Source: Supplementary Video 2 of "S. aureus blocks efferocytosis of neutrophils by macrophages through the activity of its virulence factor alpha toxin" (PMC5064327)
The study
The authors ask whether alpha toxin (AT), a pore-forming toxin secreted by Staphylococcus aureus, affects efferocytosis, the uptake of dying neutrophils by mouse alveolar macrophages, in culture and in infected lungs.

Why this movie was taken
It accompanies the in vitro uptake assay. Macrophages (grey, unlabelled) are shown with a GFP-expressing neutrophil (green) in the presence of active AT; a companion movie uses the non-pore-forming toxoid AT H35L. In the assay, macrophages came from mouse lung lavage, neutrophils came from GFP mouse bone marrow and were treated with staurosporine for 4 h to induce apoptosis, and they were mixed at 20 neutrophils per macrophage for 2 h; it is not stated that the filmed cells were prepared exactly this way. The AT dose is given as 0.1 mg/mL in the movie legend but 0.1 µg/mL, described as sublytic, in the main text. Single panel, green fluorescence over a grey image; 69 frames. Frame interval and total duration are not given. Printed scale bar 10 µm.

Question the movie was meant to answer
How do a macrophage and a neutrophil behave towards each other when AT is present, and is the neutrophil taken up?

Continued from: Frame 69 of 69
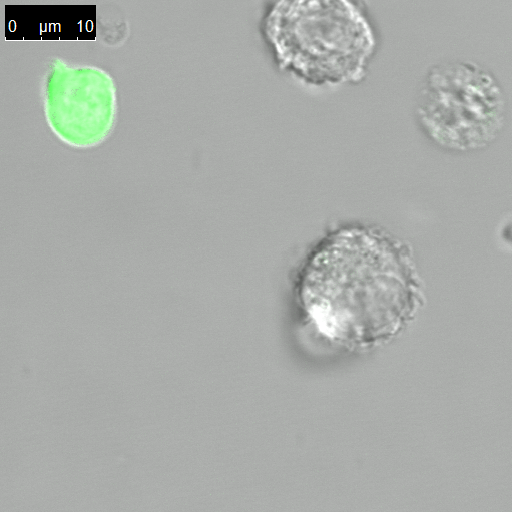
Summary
Efferocytosis requires a macrophage to bind a dying cell, read its "eat-me" signals and close an actin-driven cup around it. Here that sequence never gets beyond probable brief contact. The frame interval is unknown, so timing is by frame number.

The GFP neutrophil repeatedly extends a ragged front, then contracts, probably through actin assembly followed by myosin-driven shortening. Early cycles (frames 1–22) turn it and carry it little. It approaches to 1–2 µm by frame 26, and its smooth rear seems to abut the macrophage at frames 31–32. A fine strand spans the gap as they part at frame 33. It then separates, hesitates, passes alongside the macrophage around frames 50–56, and is about 25 µm away at frame 69, with drift probably helping late on. It stays bright with GFP throughout, so it shows no gross rupture. The signal is saturated, so partial loss would not show, and alpha-toxin pores pass only molecules below about 1–4 kDa (PMC3717774), far smaller than GFP.

The macrophage stays in place but keeps remodelling its surface, with a large fold and a bulge at frame 17 and a frilly edge again by frame 22. It forms no visible cup and does not pursue.

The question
With active toxin present, this neutrophil is not taken up: it is separate at frame 1, closest at frames 31–32, and far away, whole and still changing shape at frame 69. The macrophage ruffles but neither holds nor follows it.

The movie therefore answers the behavioural question clearly for this pair, but only partly answers whether toxin affects efferocytosis. The neutrophil behaves like a viable, motile cell, its phosphatidylserine exposure is unknown, and contact was at most brief. Non-capture could reflect toxin, missing "eat-me" signals, neutrophil movement or chance.

The companion toxoid movie is not a matched control. Its neutrophil stays almost spherical (median length-to-width ratio 1.04, against 1.46 here), shows no crawling cycles and lies beside the macrophage's protrusions. Around frame 182 of 454 it loses nearly all its GFP within about two frames, probably by rupturing, and leaves a granular remnant against the macrophage. I see no closed cup around the whole cell there either. The two movies thus differ in the state of the target as well as in the toxin, and counts from many encounters with matched targets are needed.

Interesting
First, the neutrophil often builds a new front at a neighbouring region after the old one collapses (frames 43, 56, 69). Unstable polarity or uneven adhesion could cause this. I am fairly confident of the pattern, not of the cause or any toxin role. Actin and myosin reporters, adhesion imaging and motile neutrophils with toxoid would test it.

Second, the strand at frame 33 appears only as the cells part, after their edges seem to meet. It could be a membrane tether from a weak adhesion, or a macrophage filopodium. Confidence that it spans the gap is moderate, since it is seen in one frame; its identity is uncertain. Faster imaging with membrane and actin markers, plus a phosphatidylserine probe, with active toxin versus AT H35L, would show whether binding starts and then fails.

Third, a small drifting cell carries a compact GFP-channel spot (frames 52–60; clear at 56). It could be ingested or retained neutrophil material, autofluorescence, or a bright particle. At 7–8 µm it is nearer this neutrophil's size than the macrophage's, but confidence in its origin is low. Spectral imaging, z-stacks, lineage markers and GFP-negative neutrophil controls would help.

